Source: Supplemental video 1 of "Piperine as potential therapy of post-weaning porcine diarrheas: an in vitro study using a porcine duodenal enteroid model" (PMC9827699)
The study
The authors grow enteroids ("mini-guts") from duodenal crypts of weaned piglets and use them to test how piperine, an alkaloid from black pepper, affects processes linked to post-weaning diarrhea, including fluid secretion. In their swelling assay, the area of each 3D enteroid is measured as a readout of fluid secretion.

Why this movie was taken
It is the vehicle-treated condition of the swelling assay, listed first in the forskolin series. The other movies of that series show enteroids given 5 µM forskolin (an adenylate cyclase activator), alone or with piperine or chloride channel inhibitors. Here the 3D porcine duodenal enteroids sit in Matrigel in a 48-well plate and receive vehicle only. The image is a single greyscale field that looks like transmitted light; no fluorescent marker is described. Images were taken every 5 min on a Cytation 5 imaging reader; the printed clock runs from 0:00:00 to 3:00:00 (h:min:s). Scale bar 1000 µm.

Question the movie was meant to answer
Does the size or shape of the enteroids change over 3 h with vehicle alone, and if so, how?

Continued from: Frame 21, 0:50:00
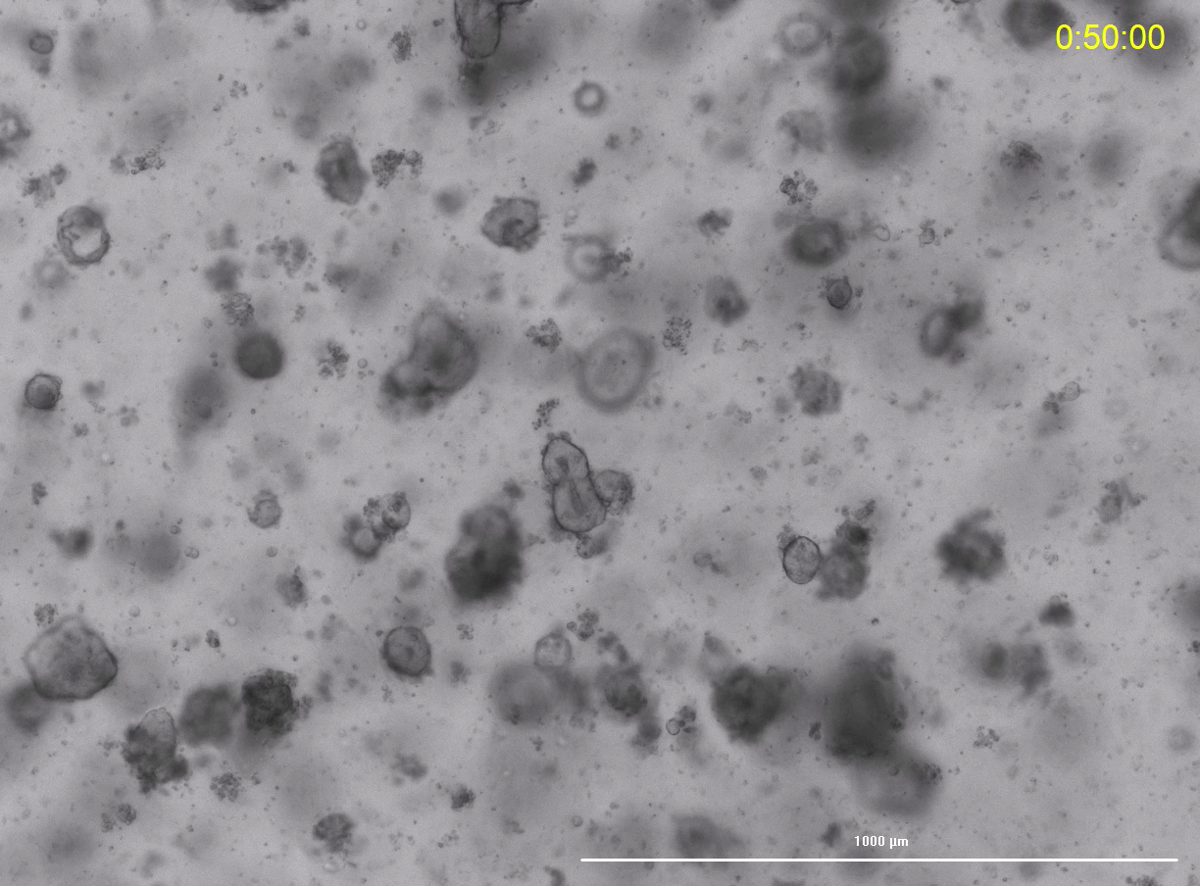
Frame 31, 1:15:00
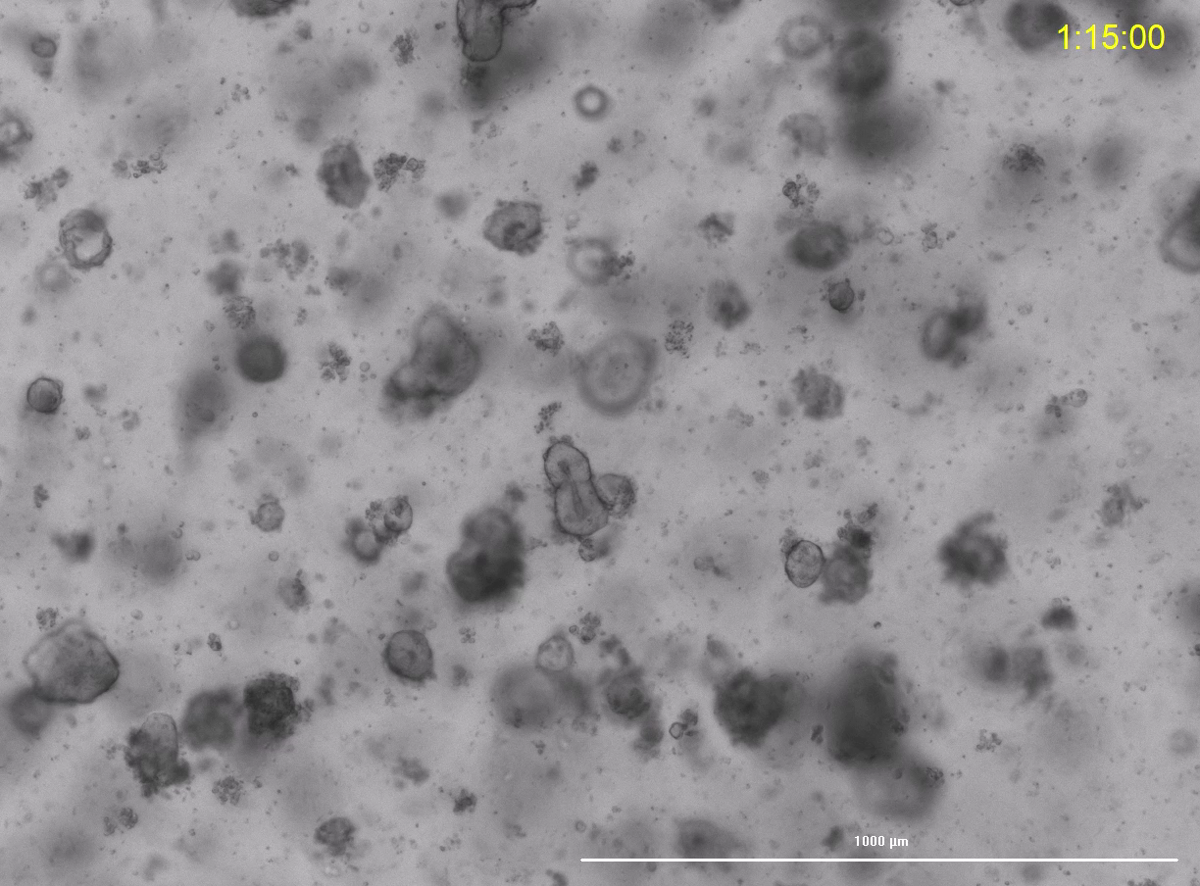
Most enteroids show no net filling or emptying at seventy-five minutes, so their basal secretion and fluid loss remain nearly balanced. The oval sac holds its size, and the dense bodies remain closed and lobed. Two sacs behave differently. The small ring-shaped sac goes on widening, to about 57 µm against 50 µm at the start, probably because its epithelium secretes slightly more than it reabsorbs or leaks. The largest sac is now about 160 µm wide, and the gain lies on one flank, as a local bulge of the wall would produce.

The two-lobed enteroid has changed subtly: its waist and the line across it look crisper by 1:10 to 1:15, and the lower lobe looks somewhat rounder, although the overall length and width barely change. Filling of one connected lumen should have widened that neck, so this is not a sign of secretion. The epithelium there may be tightening or rearranging slightly, or a small focus change may be showing the partition better; the two cannot yet be separated. The streaks inside both lobes persist.

The whole field steps back and forth again, which strengthens the case for stage repositioning over gel settling.

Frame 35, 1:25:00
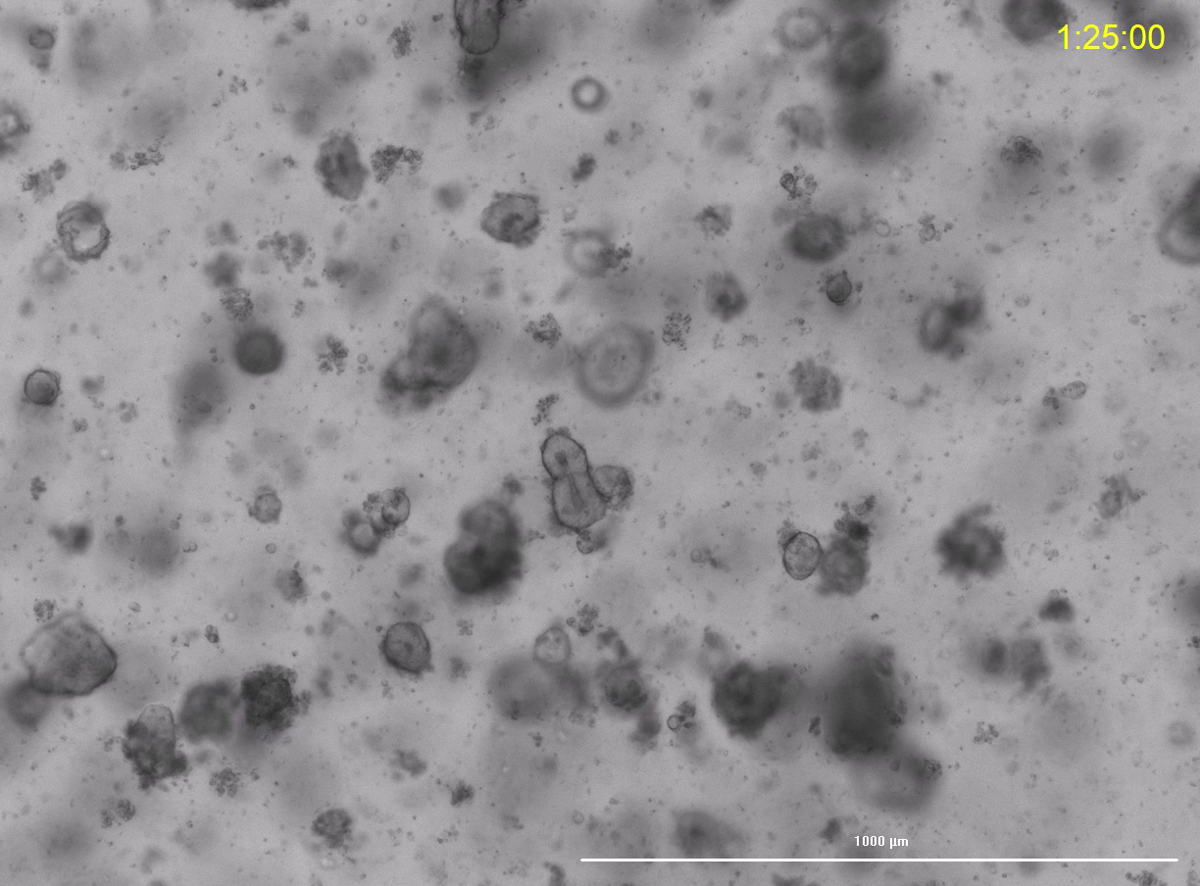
Most enteroids still hold their volume at eighty-five minutes, so their basal secretion and fluid loss remain nearly balanced. The thin-walled oval sac keeps its shape, the dense bodies stay closed, and no sac ruptures or collapses. The small ring-shaped sac keeps gaining and is now about 59 µm across; its dark wall stays as distinct as before, so simple blurring does not readily explain the wider ring. The largest sac is about 160 µm wide, with the bulge on one flank kept.

The two-lobed enteroid keeps its narrow waist, the line across it and both internal streaks, without a measurable further change in waist or length over these ten minutes. A focus change could explain the crisper look described at 1:15, but a small rearrangement of the epithelium at the waist remains equally possible. The persistent streaks show that their contents are neither cleared nor diluted visibly, as expected if little net fluid enters those lumens.

Enteroids and debris move together by about 14 µm, without cell migration.

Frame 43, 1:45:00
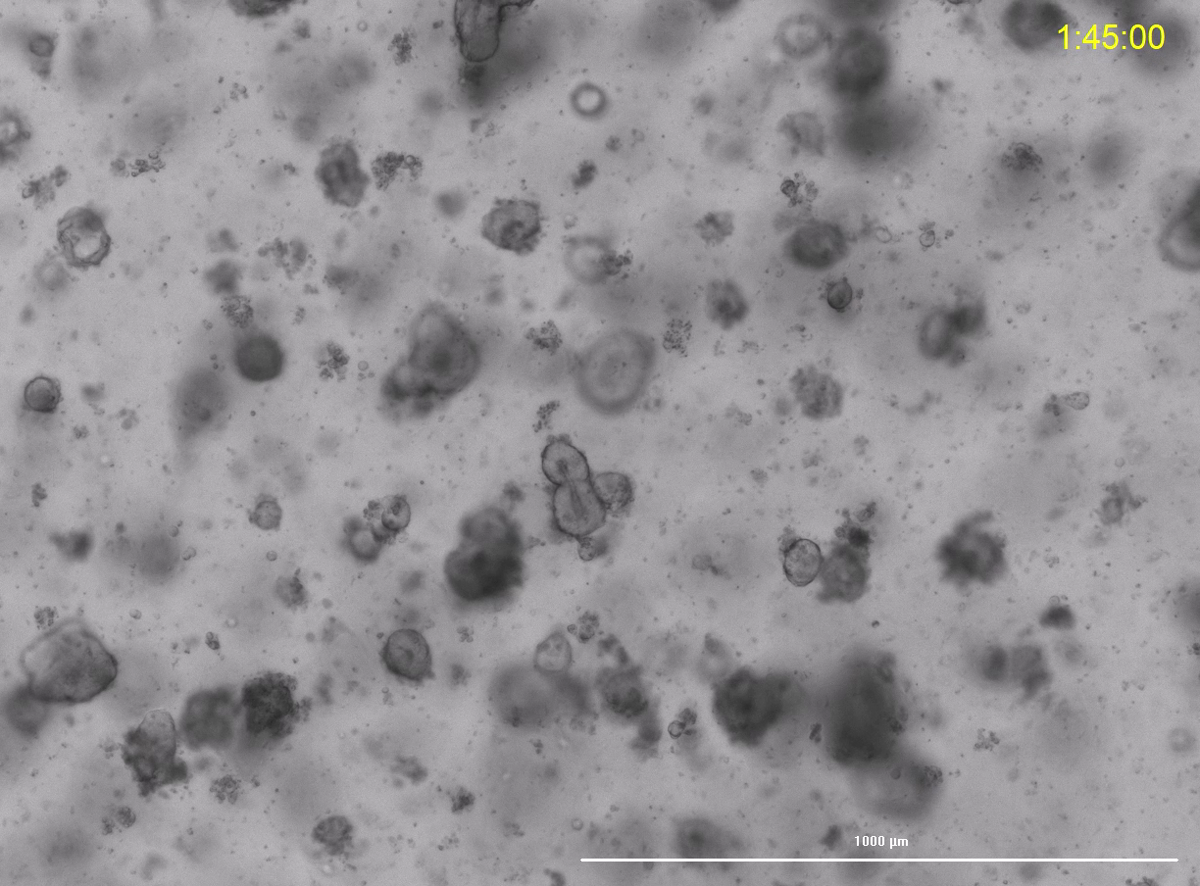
The two-lobed enteroid is now more pinched: between 1:25 and 1:45 a cleft on one flank of its waist deepens by about 4 µm, while the opposite flank stays straight and the overall length hardly changes. A one-sided inward movement is more than focus alone would be expected to give, so actomyosin tension in the epithelium may be folding the wall between two adjoining compartments with little change in volume. Sharper focus on the partition could still add to it. Filling of a single connected lumen would more likely have widened the waist. The internal streaks persist, so the contents have not visibly cleared.

Most other enteroids show no net filling at 1:45, so low basal secretion, or secretion matched by fluid loss, remains the simplest explanation. The thin-walled oval sac remains about 65 by 80 µm, and the dense bodies open no lumen. The small ring-shaped sac is again the exception, now about 62 µm across against 50 µm at the start, roughly half as much again in projected area. The largest sac is about 165 µm wide, still bulging on one flank only.

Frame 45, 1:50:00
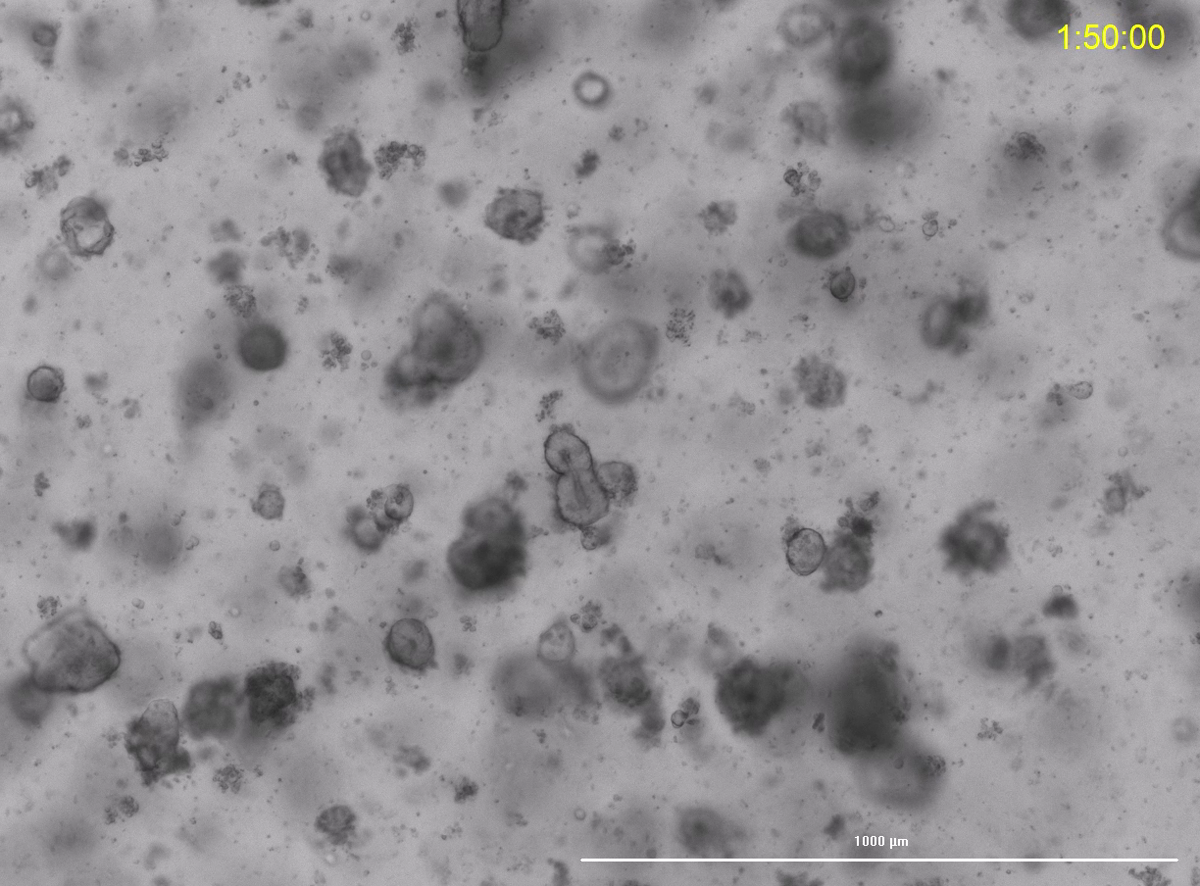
Most enteroids still neither fill nor empty over the five minutes to 1:50, so basal secretion and fluid loss remain close to balance. The oval sac keeps its size beside its dense neighbour, and the dense bodies open no lumen. The small ring-shaped sac holds at about 62 µm across and the largest sac at about 165 µm, so their slow gains are too small to show over so short a step.

The two-lobed enteroid keeps the cleft described at 1:45 without deepening it further. Its length holds at about 175 µm, and the lower lobe still has a blunt, squarish end. A cleft that forms and then stays is compatible with a small, slow fold of the epithelium; five unchanged minutes neither support nor exclude continued tightening. The lower streak still runs up toward the waist as a narrow line. If it is a slit-like lumen between thick walls, it has not opened, as it probably would if fluid were accumulating; if it is mucus or shed cells, it has not been displaced.

Enteroids and debris shift together by nearly 20 µm, without cell migration.

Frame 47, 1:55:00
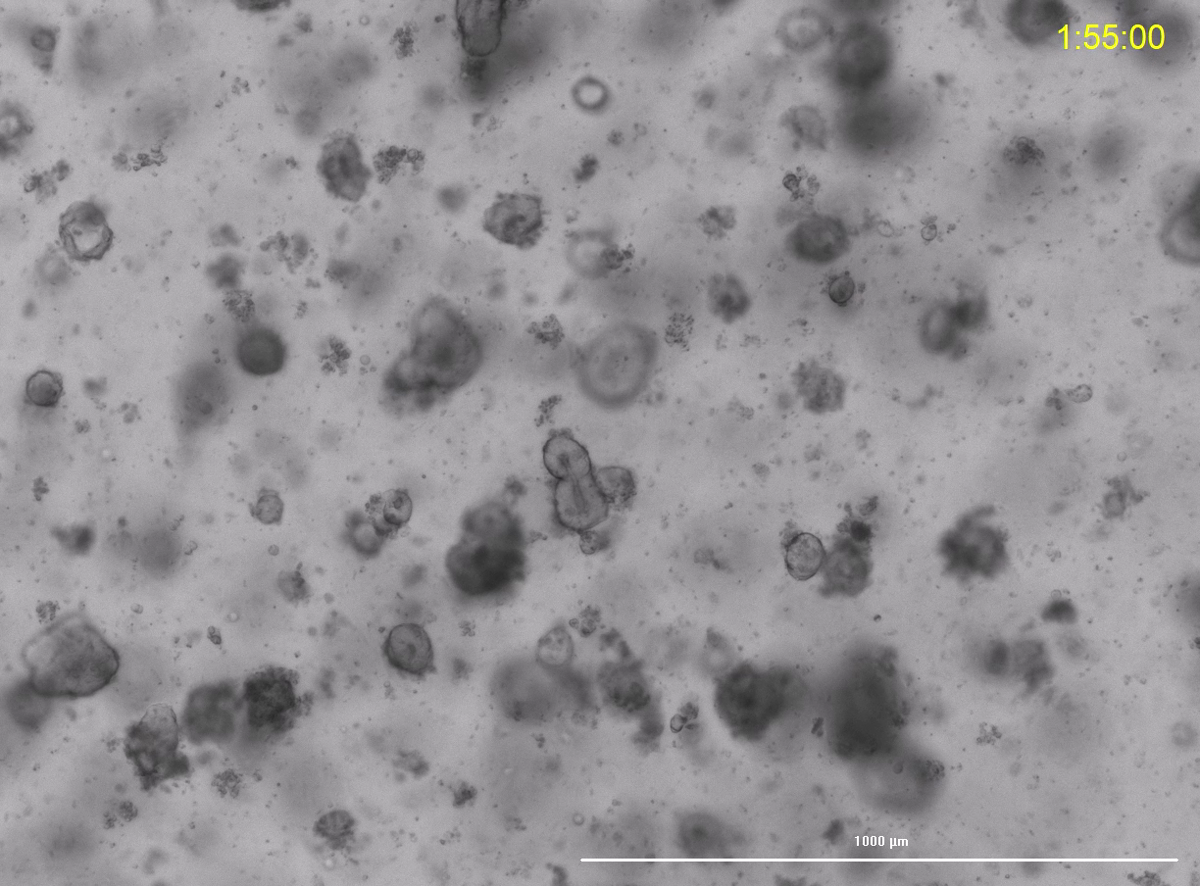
Most enteroids again neither fill nor empty by 1:55, so basal secretion stays low or is matched by absorption and leak. The oval sac beside its dense neighbour keeps its size, the small ring-shaped sac stays near 62 µm and the largest sac near 165 µm, and the dense bodies open no lumen. Five minutes is too short to show the slow widening of the last two.

The two-lobed enteroid holds its length, and the cleft on one flank of its waist stays as deep as at 1:50, so this shape is lasting rather than a single soft or sharp frame. Its lower streak now looks like two close, parallel lines running up toward the waist. That fits a slit-like lumen between facing apical surfaces somewhat better than a plug of mucus or shed cells, but a fold in the wall seen in slightly sharper focus could look the same. If it is a slit, the epithelium is thick and nearly closed there, and vehicle alone has not filled it.

Enteroids and debris shift together by roughly 8 µm, without cell migration.

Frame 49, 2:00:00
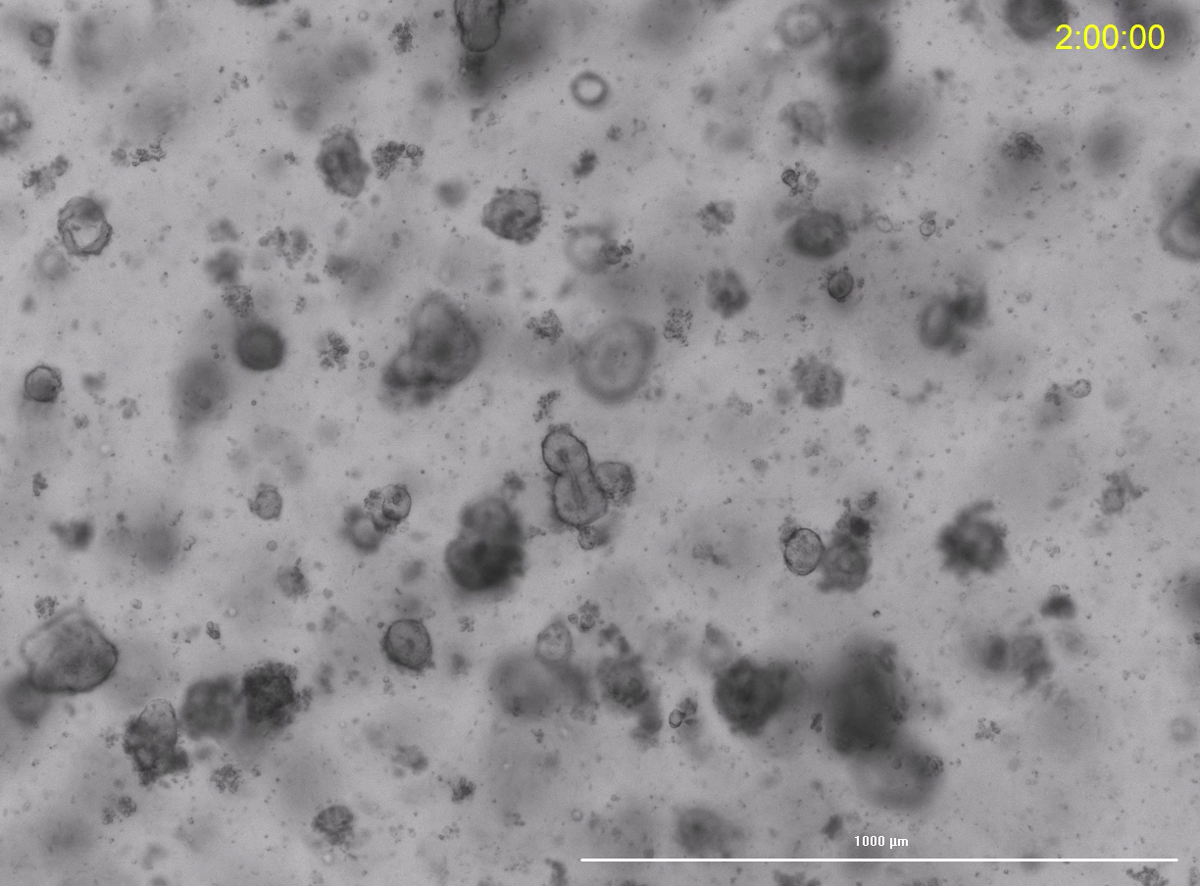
Most enteroids still neither fill nor empty at two hours, so basal secretion is low in them or is matched by absorption and leak. The rounded sac with the dark patch stays about 80 µm across, and the dense bodies open no lumen. If a 4 µm diameter change is about the smallest detectable, net filling in that sac has probably averaged less than about 8% of volume per hour. Faster secretion balanced by absorption would still be invisible.

Two sacs exceed such a limit. The small ring-shaped sac has gone from about 50 to 64 µm across since the start, or about 1.6 times its projected area, without any step, as steady slow secretion into one sealed lumen would give. The largest sac is about 13 µm wider than at the start, but only one flank has moved, so its wall is bulging or unfolding there rather than rounding up.

The dark patch in the rounded sac and the streaks in the two-lobed enteroid neither spread nor clear. The lower streak has not widened since 1:55, so if it is a slit-like lumen, it is not opening. Enteroids and debris again shift together, by about 8 µm.

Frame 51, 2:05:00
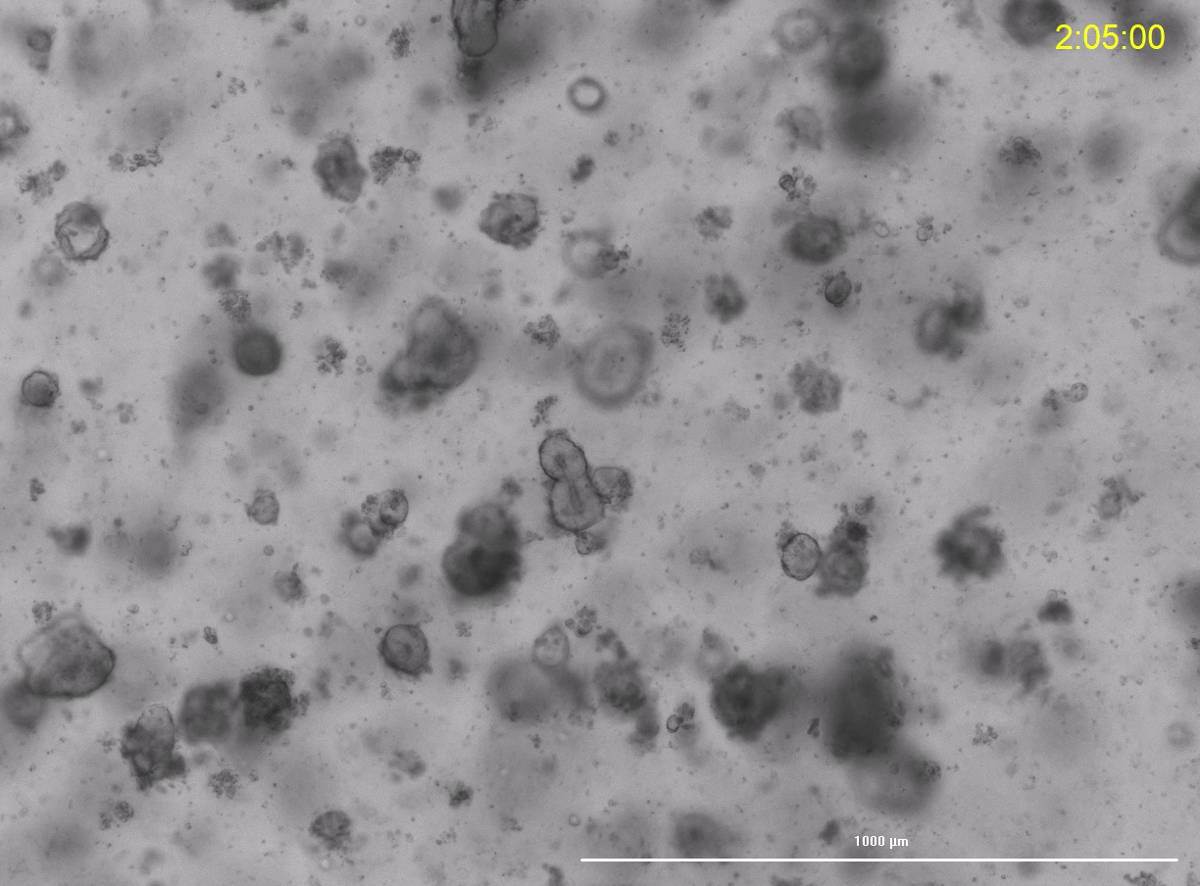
Most enteroids again neither fill nor empty by 2:05, so basal secretion stays low or is matched by absorption and leak. The oval sac remains about 65 by 80 µm, and the dense bodies open no lumen. The streaks in the two-lobed enteroid neither widen nor clear, and its length is about 175 µm at both 2:00 and 2:05. The small ring-shaped sac stays near 64 µm and the largest sac keeps its one-sided bulge, with no further gain that five minutes could show.

The oval sac still touches its dense neighbour without flattening further against it or merging. In other organoid work, touching epithelia can fuse, but usually over many hours, so two hours of stable contact does not rule that out. The fine mottling across this sac is probably its epithelial wall seen face-on, not material filling the lumen.

Enteroids and debris shift together by about 10 µm, without cell migration.

